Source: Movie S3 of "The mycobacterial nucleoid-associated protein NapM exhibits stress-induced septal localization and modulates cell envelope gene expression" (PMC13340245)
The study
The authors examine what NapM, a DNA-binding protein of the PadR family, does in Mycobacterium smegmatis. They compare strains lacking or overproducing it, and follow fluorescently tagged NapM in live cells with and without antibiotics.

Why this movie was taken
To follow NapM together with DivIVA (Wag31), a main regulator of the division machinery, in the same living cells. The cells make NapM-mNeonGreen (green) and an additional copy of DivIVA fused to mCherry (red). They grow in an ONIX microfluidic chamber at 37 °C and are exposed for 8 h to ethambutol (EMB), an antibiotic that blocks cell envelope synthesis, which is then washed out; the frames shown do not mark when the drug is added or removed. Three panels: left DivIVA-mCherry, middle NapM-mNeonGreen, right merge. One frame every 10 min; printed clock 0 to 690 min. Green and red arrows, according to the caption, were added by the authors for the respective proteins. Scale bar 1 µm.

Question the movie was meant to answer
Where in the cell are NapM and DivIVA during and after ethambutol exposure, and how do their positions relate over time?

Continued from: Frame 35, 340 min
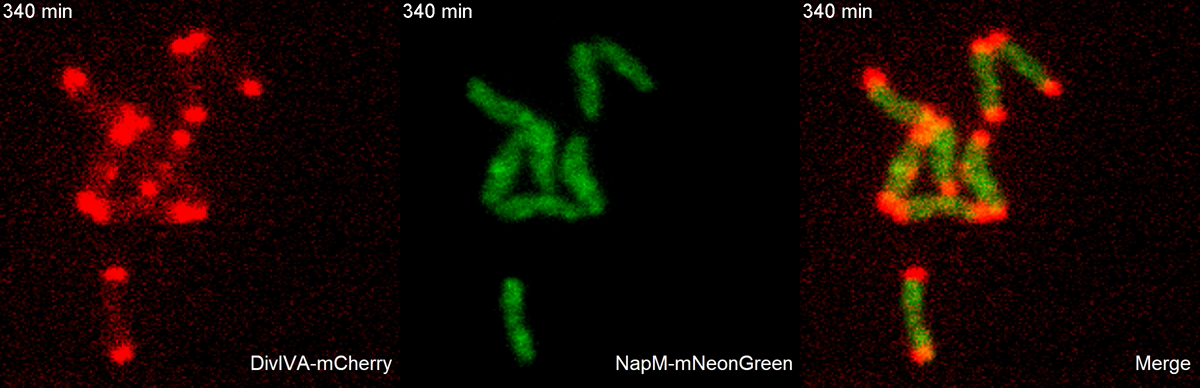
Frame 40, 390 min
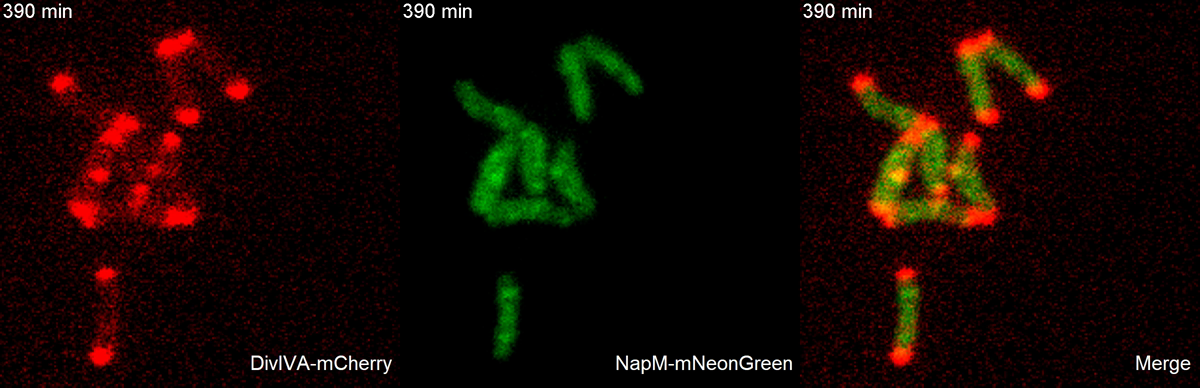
The cells have all but stopped elongating about 250 min after "+ EMB" appeared, yet they keep DivIVA at sites away from their poles. The detached daughter and the older V-pair's arms stay within a few percent of their 340-min lengths. This strengthens the case for inhibited polar growth, though an untreated comparison is still missing. In related species, ethambutol blocks cell wall synthesis at the poles while new septa still form (PMC5296602).

The focus in the V-pair's arm, which rested on one frame, persists through 390 min, and the authors' arrow marks DivIVA there at 350 min. It becomes stronger and broader within the cell body, as a division site would. The retained lower daughter also keeps its weaker focus at one edge, where its outline remains kinked; that one could be a misplaced growth zone, but no branch has grown out.

NapM overlaps the V-pair focus without a gap, so a completed septum is not evident. At 360, 380 and 390 min it is 30-40% brighter there than in the body on either side, but not at 370 min. That is just beyond its ordinary unevenness, so local gathering is possible; NapM still stays off the polar DivIVA foci.

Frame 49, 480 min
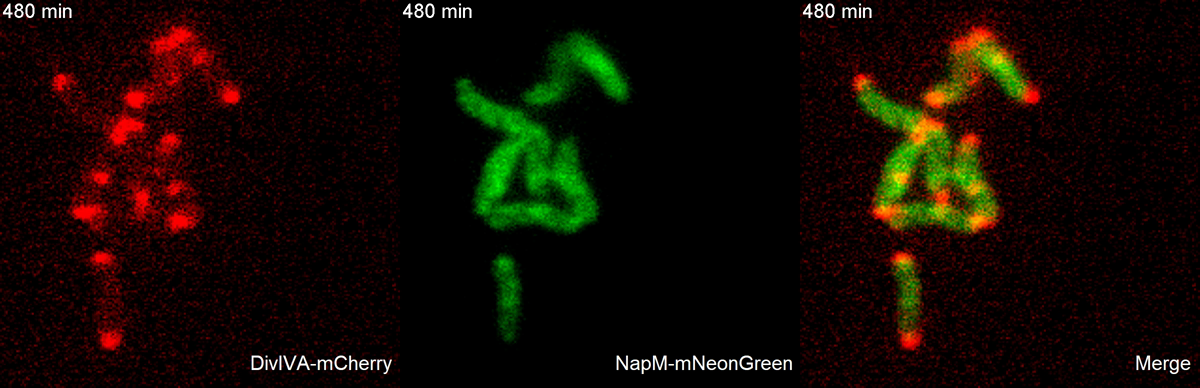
NapM now brightens where a new DivIVA focus forms in the retained lower daughter. The focus is clear by 440 min, when the authors' arrow marks DivIVA, and persists through 480 min, nearer one end than the older edge focus, which weakens. NapM there is 30-50% brighter than the body on either side from 440 to 470 min, peaking at 470 min, when a second arrow by the authors marks NapM. That exceeds its ordinary unevenness, and the poles hold strong DivIVA without such a patch, so bleed-through does not explain it. NapM may be gathering at a maturing division site, or DNA may be packed there; no DNA label separates these.

Elongation stays nearly arrested about 340 min after "+ EMB" appeared. The V-pair's arm keeps its body focus without clear NapM enrichment, and another DivIVA focus appears in the isolated V-pair's outer arm from about 450 min. No branch or separation follows.

That pair's other arm swings toward the cluster between 420 and 430 min, opening the hinge from roughly 45° to 75-80°. It curves and loses NapM signal while its sister brightens; tilt is likely, though damage cannot be excluded.

NapM brightens across the cluster but not in the detached daughter, while several DivIVA poles dim, perhaps through redistribution or mCherry bleaching.

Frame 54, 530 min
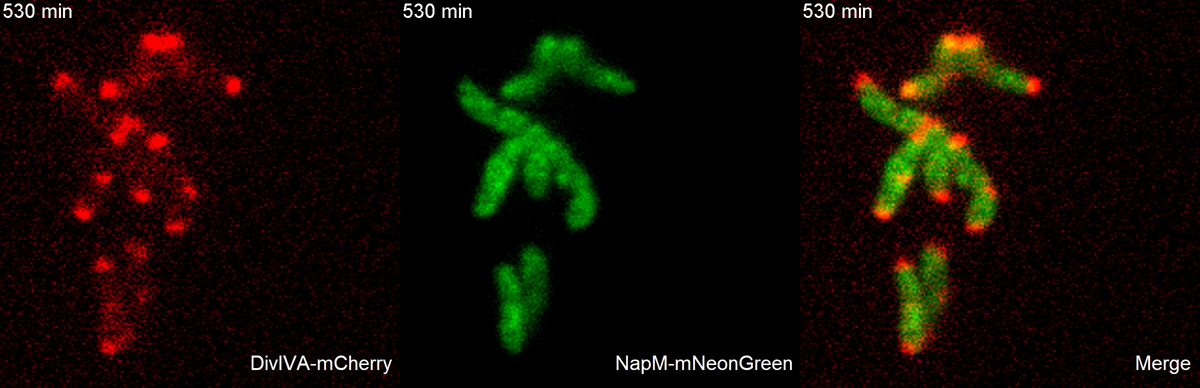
The retained lower daughter bends sharply at the site where DivIVA and NapM had gathered, about 370 min after "+ EMB" appeared. It is nearly straight at 500 min, with NapM again bright at the focus, and by 510 min it is bent by about 40°. DivIVA then lies along the outer edge of the bend, as in the pre-drug V-snaps, and NapM narrows there instead of brightening. This is probably a smaller V-snap, so the focus most likely marked a division site, some 70-80 min after it became clear. The next arm moves in the same interval, so an outside push could have contributed.

That arm of the older V-pair swings away, opening its hinge by roughly 20°, then breaks free by 530 min and lies beside the detached daughter. The snapping cell may have levered it off, since the detached daughter hardly moves when it swings; flow could have finished the separation. As it swings, a mid-body DivIVA focus of its own becomes distinct from the upper sister's pole, where it also bends slightly. Both parts still hold NapM, so neither has visibly lysed.

The isolated V-pair's hinge reopens by about 25° between 490 and 500 min. NapM evens out between its arms, favouring tilt over damage, and the outer arm's DivIVA body focus fades, so that site is uncertain.

No clear elongation resumes, and NapM still does not follow DivIVA to the poles.

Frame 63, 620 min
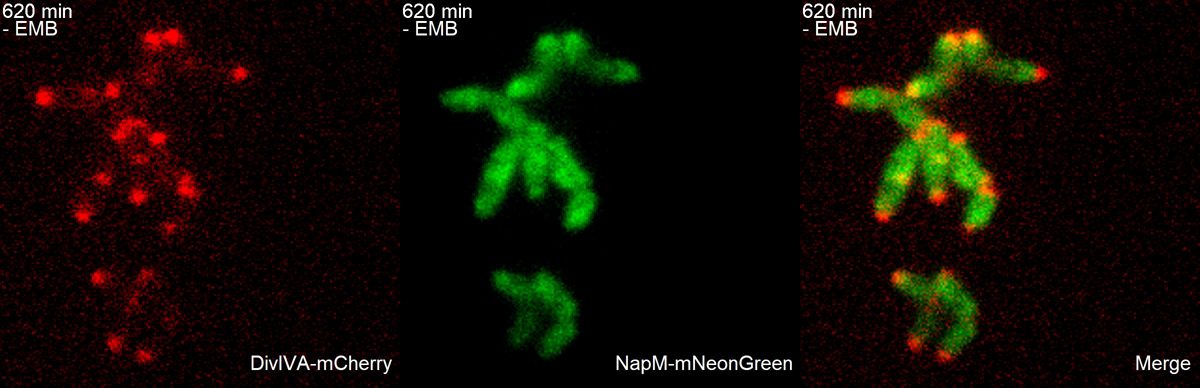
Washout is now marked: "- EMB" first appears at 620 min, 8 h after "+ EMB", so this interval belongs almost entirely to treatment. Cells keep bending at body DivIVA sites under the drug. In the upper sister's outer half, faint DivIVA strengthens to a distinct focus by 590-600 min, NapM is about 40% brighter there at 600 min, and by 610 min that segment has bent by some 30° more. A septum giving way would do this, although the isolated V-pair's tip touches there and could act as a pivot. Its inner half also gains a DivIVA focus by about 610 min.

The V-pair's arm keeps its DivIVA focus, and NapM becomes roughly 30% brighter there by 580-600 min, just after the authors' arrow marks it at 570 min, but this arm has not bent. In the bent lower daughter, the DivIVA along the outer edge strengthens while the nearby pole dims, and NapM stays narrow beside it.

The two detached cells bend near their middles, by some 50-65°, between 540 and 570 min. In the freed arm the bend lies at its mid-body DivIVA focus; in the other cell only faint DivIVA marks it. Division sites giving way are likely, though tilt and contact contribute; both retain NapM and polar DivIVA, so lysis is not evident.

NapM also brightens near the isolated V-pair's inner pole, where contact with the upper sister makes recruitment uncertain.

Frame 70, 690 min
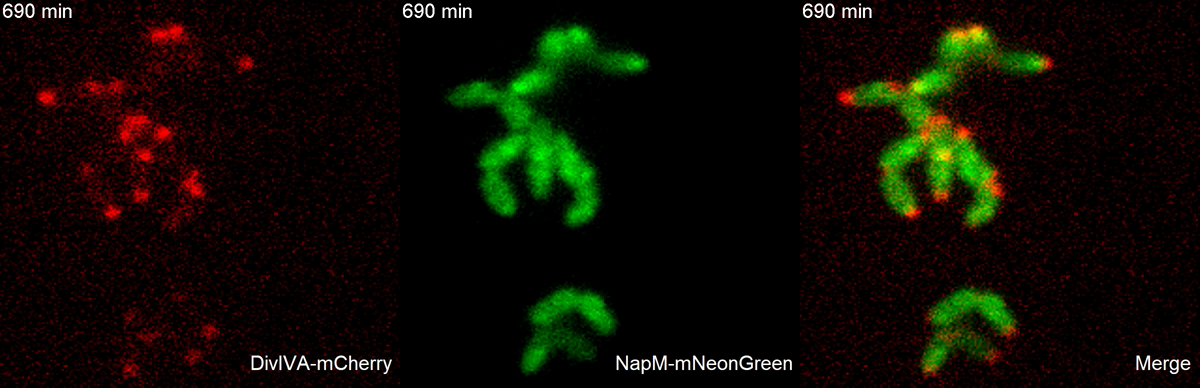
The remaining arm of the older V-pair now snaps at its DivIVA body focus soon after washout. It is almost straight at 640 min, as that focus brightens, and by 650 min has bent by about 70°, leaving an angle near 110°, close to the pre-drug V-snaps. This focus, present since 340 min, therefore most likely marked a division site. Its wait of about 310 min is long against the 90 min or so of the untreated isolated cell, so separation may have stalled here. Resumed envelope synthesis could have finished it, but similar bends occurred at other sites before washout, so drug removal need not be the trigger; medium flow could also have broken the joint. DivIVA then fades and lies along the outer edge, while NapM, earlier bright at this site, narrows at the hinge.

DivIVA sharpens in the upper sister's inner half beside it, where bright NapM overlaps without proving recruitment.

The two detached cells rotate together between 620 and 630 min, probably moved by the medium exchange, and stay bent. One regains NapM signal; in the other, one half is bright and the other dim, so tilt out of focus explains the dimness better than damage.

No cell clearly elongates within 70 min of washout, so growth recovery is not established, and NapM still stays off most polar DivIVA.

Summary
*M. smegmatis* grows from its poles. DivIVA marks those tips and also the division sites, which become the daughters' new poles. Before "+ EMB" appeared at 140 min, the long rod lengthened by about 30% in 110 min and three divisions advanced: two cells V-snapped (50–60 and 120–130 min), and the long rod's mid-cell DivIVA split into paired foci by 110 min.

The response to ethambutol was delayed. Slower elongation continued to about 290 min, and a daughter broke away by 280 min. Elongation then nearly stopped, consistent with blocked polar growth, although no untreated cells are shown for comparison. DivIVA kept appearing at body sites, and several of these bent abruptly during treatment: the lower daughter (500–510 min), both detached cells (540–570 min) and the upper sister's outer half (600–610 min). These are probably division sites giving way. In related species ethambutol blocks polar wall synthesis but not septum formation (PMC5296602).

"- EMB" appeared at 620 min. One arm snapped at its DivIVA body focus between 640 and 650 min, but no cell clearly elongated by 690 min. NapM filled the cell bodies throughout and looked brighter late, without obvious lysis.

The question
NapM occupies the cell bodies before, during and after ethambutol, as a nucleoid-associated protein could, while DivIVA sits at poles and division sites (0, 150, 260 min). During treatment DivIVA also appears along the bodies (340 min onward), so the two overlap more. Some of that overlap is local: NapM is 30–50% brighter than its surroundings at the lower daughter's DivIVA focus (440–470 min, marked by the authors at 470) and 30–40% brighter at two others (V-pair arm, 360–390 and 580–600 min; upper sister, 600 min). DivIVA comes first at these sites. After a site bends, NapM narrows there, as it does at mature septa (260–270 min). NapM does not gather with DivIVA at most poles. Without a DNA label, nucleoid binding and direct recruitment are unproven; with only 70 min after washout, recovery remains open.

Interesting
1. NapM may mark maturing division sites: DivIVA gathers, NapM brightens, then the cell bends. In the study's companion movie of NapM-overproducing cells, mid-cell NapM bands likewise precede V-snaps during ethambutol. Confidence is moderate; packed DNA or trapped cytoplasm could also brighten a site. A DNA stain, a free fluorescent protein and a septal wall label would test it.

2. Division continues while polar growth stops, but its last step may be slow. One DivIVA focus waited about 310 min before its cell snapped, against about 90 min before the drug and 70–80 min at another drug-treated site. Confidence in a stall is low, from one cell. Fluorescent D-amino acids and a mock medium switch would separate late septum closure, resumed synthesis and flow.

3. NapM brightens late (displayed signal up by about 80% from 330 to 620 min) while DivIVA foci dim. Ethambutol induces *napM* in *M. tuberculosis* (PMC6377630); synthesis without dilution by growth, focus, display scaling and mCherry bleaching could also contribute. Confidence is low to moderate. Immunoblots, a *napM* promoter reporter and swapped fluorophores would test it.

